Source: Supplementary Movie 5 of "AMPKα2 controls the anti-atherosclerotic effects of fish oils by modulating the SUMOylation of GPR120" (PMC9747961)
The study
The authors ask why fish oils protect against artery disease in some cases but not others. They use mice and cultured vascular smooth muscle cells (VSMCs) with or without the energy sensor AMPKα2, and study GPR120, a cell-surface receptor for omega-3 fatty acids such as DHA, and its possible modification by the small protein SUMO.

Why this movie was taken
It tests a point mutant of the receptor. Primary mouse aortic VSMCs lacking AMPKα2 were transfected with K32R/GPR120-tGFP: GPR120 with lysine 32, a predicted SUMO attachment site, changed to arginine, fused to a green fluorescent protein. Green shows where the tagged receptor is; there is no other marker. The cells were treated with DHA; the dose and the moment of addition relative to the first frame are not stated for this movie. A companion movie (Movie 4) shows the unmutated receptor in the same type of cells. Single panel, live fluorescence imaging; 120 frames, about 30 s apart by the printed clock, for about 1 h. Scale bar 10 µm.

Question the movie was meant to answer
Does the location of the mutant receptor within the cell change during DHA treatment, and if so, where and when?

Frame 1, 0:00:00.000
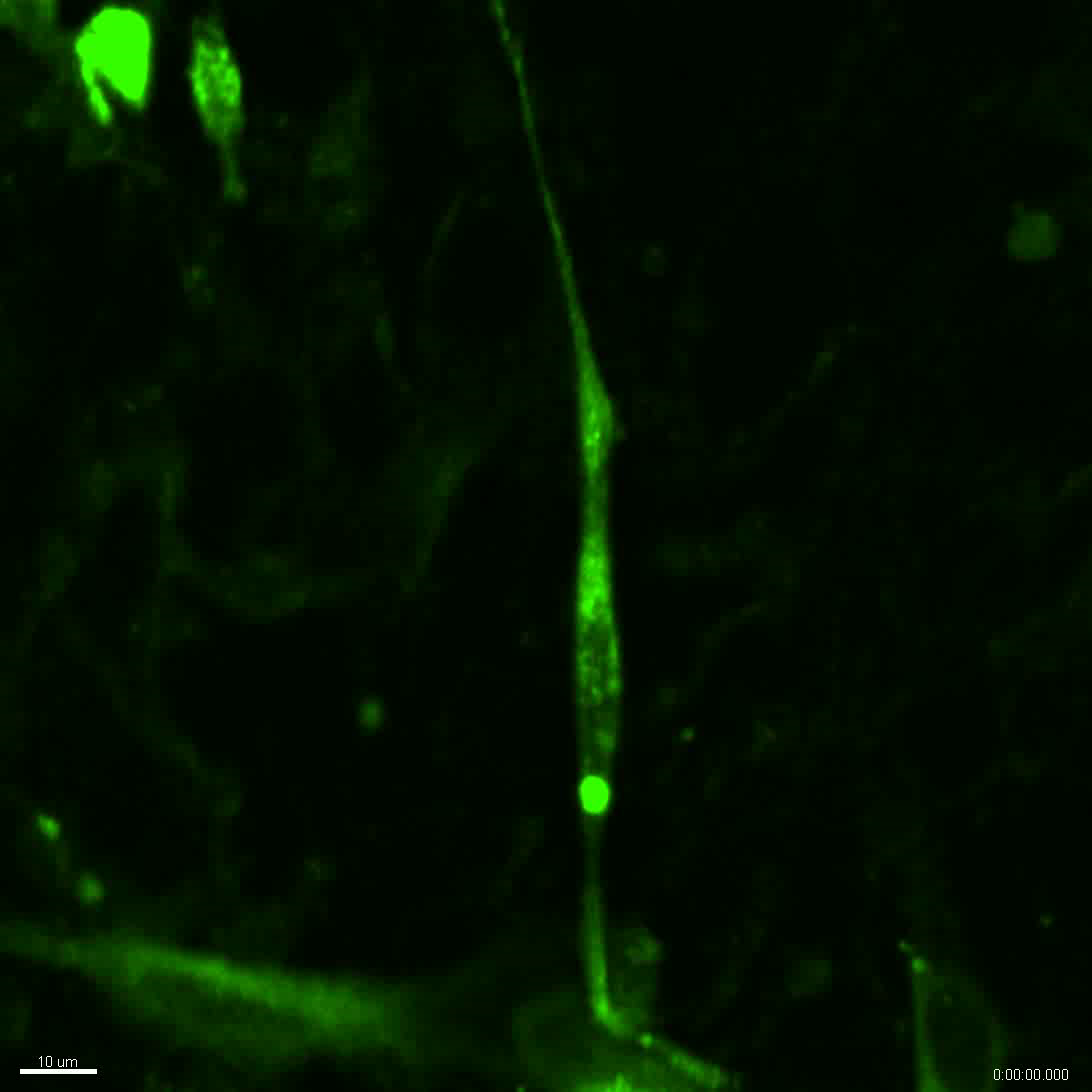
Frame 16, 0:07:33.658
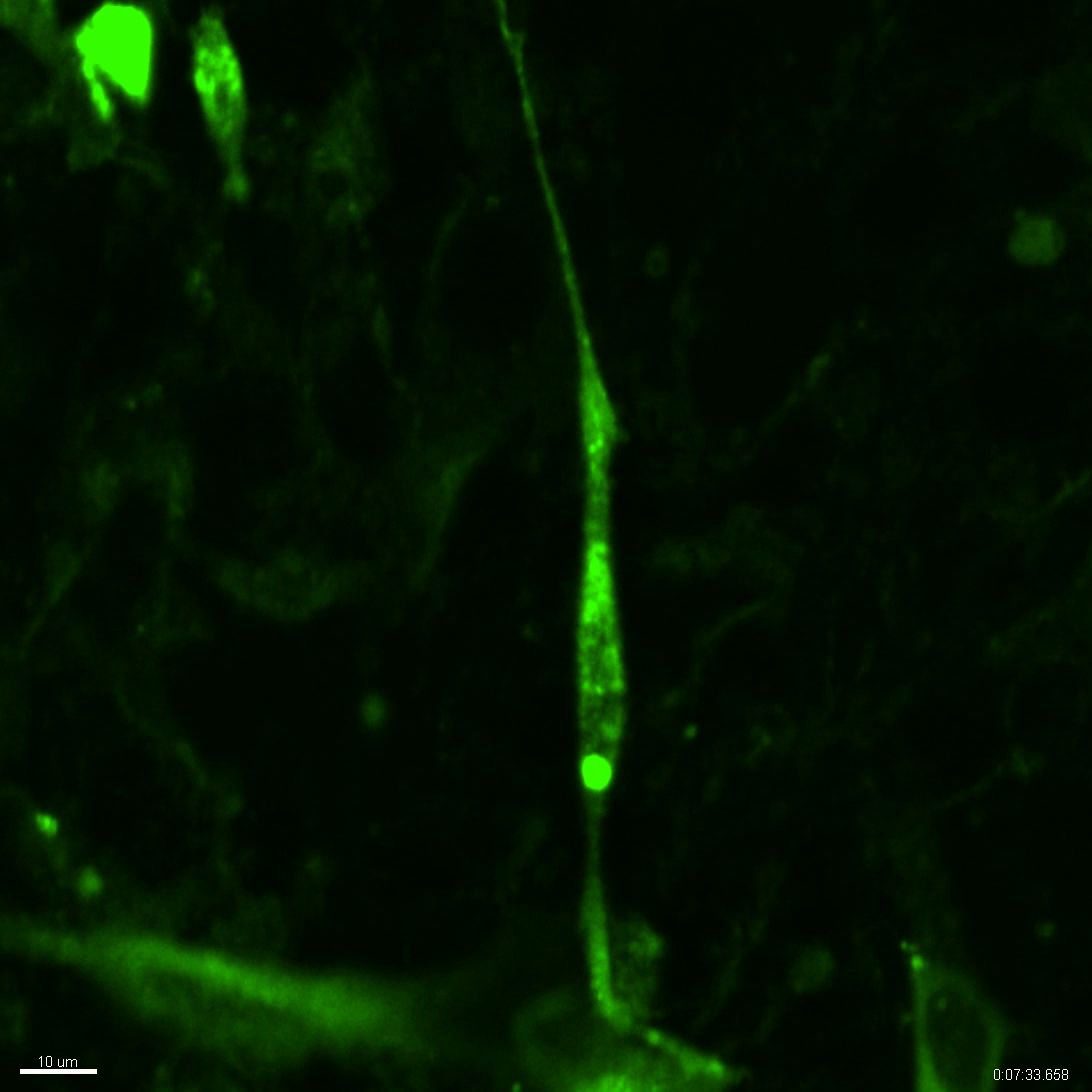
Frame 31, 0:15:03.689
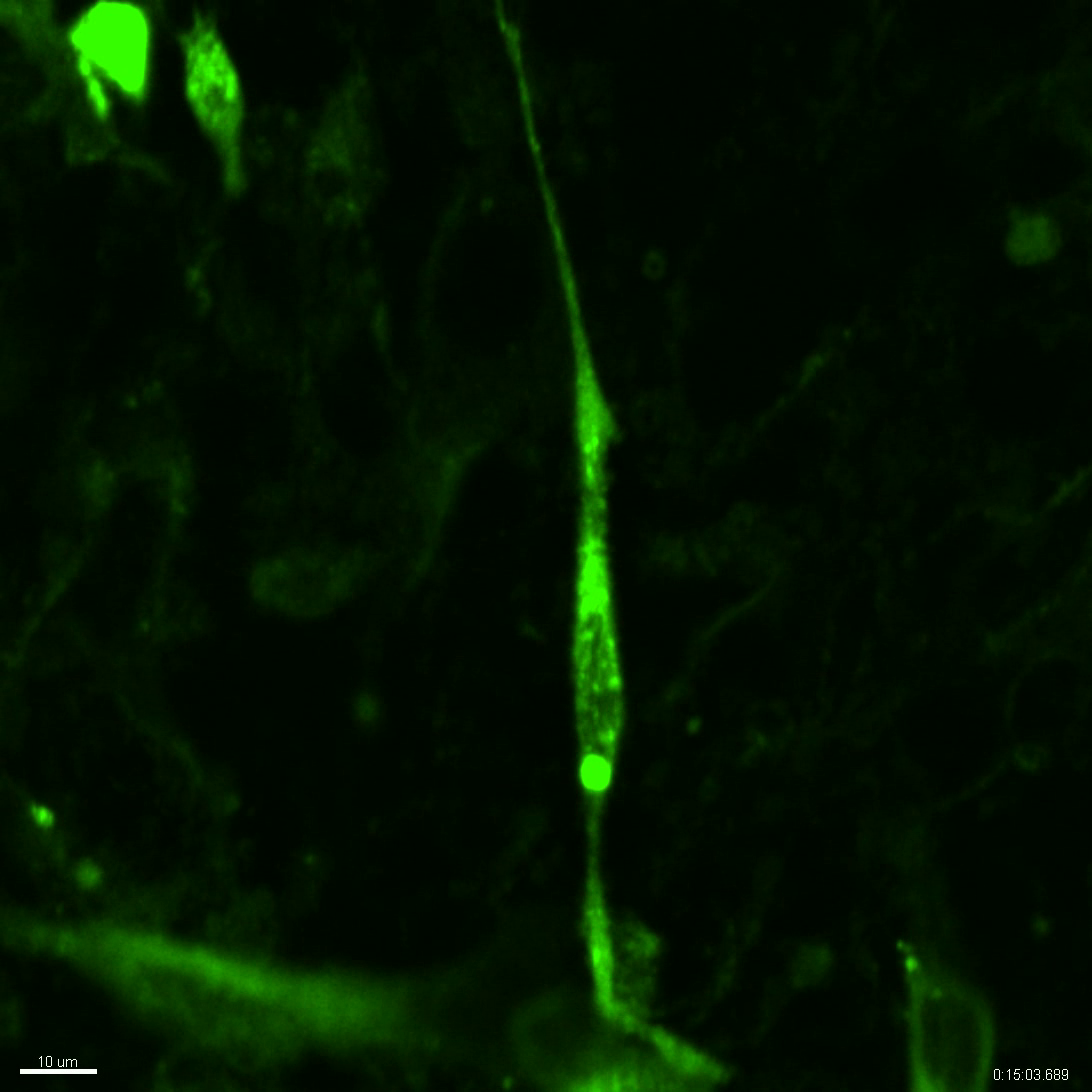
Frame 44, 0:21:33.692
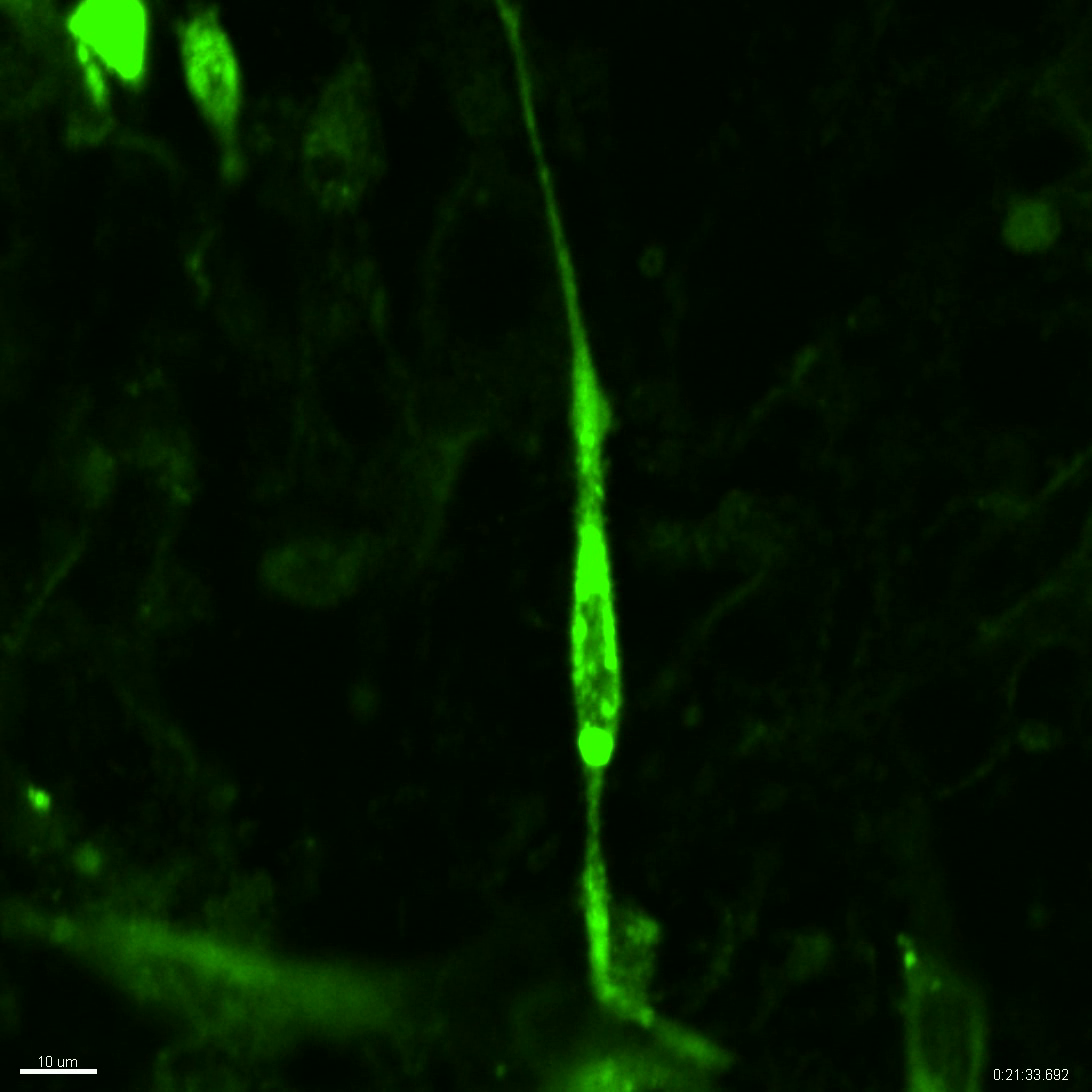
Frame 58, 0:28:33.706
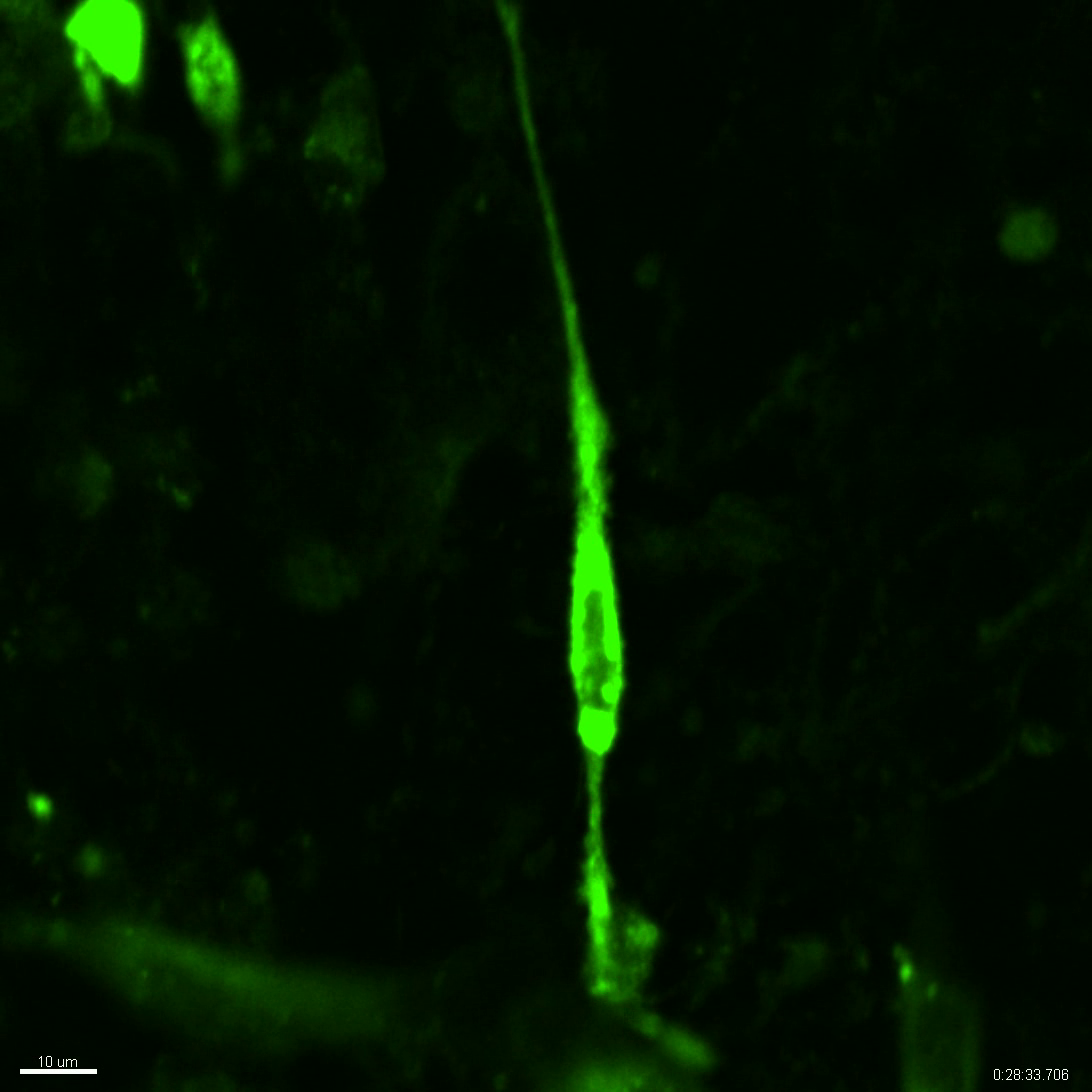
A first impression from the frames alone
Neighbours compact in sequence, starting before the central cell's main contraction. Seen: the faint cell to the left changes from a wide crescent (frames 1-7) to a compact oval (about frames 18-31), then a small mottled disc (about frame 62 onward). Other faint cells lose thin processes at about frames 50-62, as the central cell starts sustained shortening. Inference: this looks like a culture-wide retraction with cell-specific delays, starting within the first 10 min rather than only at 25-30 min. Dim cells respond too, so strong receptor expression may not be required. DHA, light stress, temperature or medium change could drive it; focus drift exaggerates the loss of thin processes.

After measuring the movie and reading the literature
Dim neighbour lets go; field fades later
During the fish-oil movie one dim neighbouring cell lets go at one end at about 7 minutes, and thin structures across the field fade together at about 27-30 minutes, which may be cell retraction or injury, but a focus change explains the second event nearly as well.

The second event below cannot be settled from this file: there is no z-stack, viability or membrane dye, vehicle or unilluminated field, and the time of DHA addition is unknown.

The movie asks where a mutant fish-oil receptor goes in one bright cell. The first reader noticed the dim surroundings changing. They do, in two distinct ways.

First, one crescent-shaped cell on the left (1 cell, 1 event) holds its shape for about 7 min. Its left arm then lets go between frames 14 and 15 and recoils by about 8 µm in 3 min, slowing as it goes. Neighbours and debris stay put and sharp. This is a genuine cell movement, and ordinary for a contractile cell.

Second, thin structures fade across the field. Dim area above background falls from 42% at frame 52 to 17% at frame 64 and does not return. All 10 structures I chose fell by 47-91%, reaching half-loss at frames 54.7-59.6. I did not count cells. Near-synchrony replaces the claimed cell-by-cell sequence. Small mottled discs remain; in 6 of 6 usable, selected discs the interior holds far better than its surroundings. They may be nuclei or shrunken bodies, but no marker says which.

Is the fading real? Loss without recovery, beads left on a track and shape change in the left and central cells favour retraction or injury, about 50%. Focus drift is close behind at about 42%: four of five right-hand regions fade after all the left-hand ones, as a tilted dish would give; 5 of 6 discs brighten later; the central cell's upper process broadens from 10.5 to 17 px; and a debris spot dims before the event. Spot width is unchanged, but only 89 of 236 later spots match earlier ones, so that test is weak.

The order claim is half right: the left cell releases before the central cell's main shortening, but the central cell was already moving in frames 1-17.

Field-wide fading appears in 0 of 3 other 1-h DHA movies, of which only Movie 4 is a good control. There one bright cell retracts. The cause is untested.

The passages searched do not mention this, and Fig. S4F shows an early-looking shape. The nearest opened paper, PMC4586576, reports DHA toxicity in smooth muscle cells at 150 µM over 24 h; light injury is also well known (PMC11567556). What remains is mainly a caution: receptor location was judged while the cell was changing shape and focus was uncontrolled.

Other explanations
Focus drift, perhaps through a tilted dish, as the main cause of event B: about 42%. For: the 'against' list above; thin flat structures are lost while taller bodies persist. Against: upper-process broadening is gradual, without a step at frames 54-60. It does not explain event A.

Bleaching: under 3%. Loss is sigmoidal over a few minutes after a nearly flat period, and the central cell brightens.

Display rescaling or compression: under 3%. Background stays at 7-8. Frame 1 is blocky, so the earliest outline is imprecise.

Signal spreading from the central cell: under 3%. No radial order in 10 regions.

K32R-receptor-driven contraction: under 5%. Very faint structures fade too, but whether those cells are untransfected is unknown, and no antagonist or empty vector was filmed.

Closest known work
Nearest, opened: PMC4586576. Rat VSMCs; DHA lowers viability at 150 µM for 24 h, through 4-HHE with cleaved caspase-3. Same: DHA can harm VSMCs. Differs: three times the dose, 24 h, no live shape imaging. Left as new, if event B is real: loss of thin cytoplasm in about 30 min; but neither its reality nor a DHA cause is established.
Opened: PMC11567556. Light damage in live confocal imaging of intestinal organoids; lists blebbing, abnormal motility and death as usual signs. Same class of rival; different system, no DHA.
Not opened: PMC6102239 (abstract), DHA cytotoxicity in H9c2 cells; PMC5143742 (abstract), FFAR4 not required for some omega-3 effects.
My searches (28-31, 34, 39) found no report of near-synchronous VSMC retraction within minutes of DHA; they cover titles and abstracts only.

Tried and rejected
Tile-by-tile onset map: noisy; plane fit R²=0.05, which neither supports nor excludes tilt. First disc traces used misconverted coordinates; replaced by a check. Fixed-threshold central-cell length jumps as brightness crosses threshold; replaced by a check, whose edge values at frames 31-56 are also threshold-merged and unused. Dot widths in a check were unstable. The a check row 'Rdisc_left' is contaminated by the central cell and unused. In Movies 1 and 2 the dim mean lies below the assumed offset and dim cells are sparse, so only the time course is read and they are weak controls.

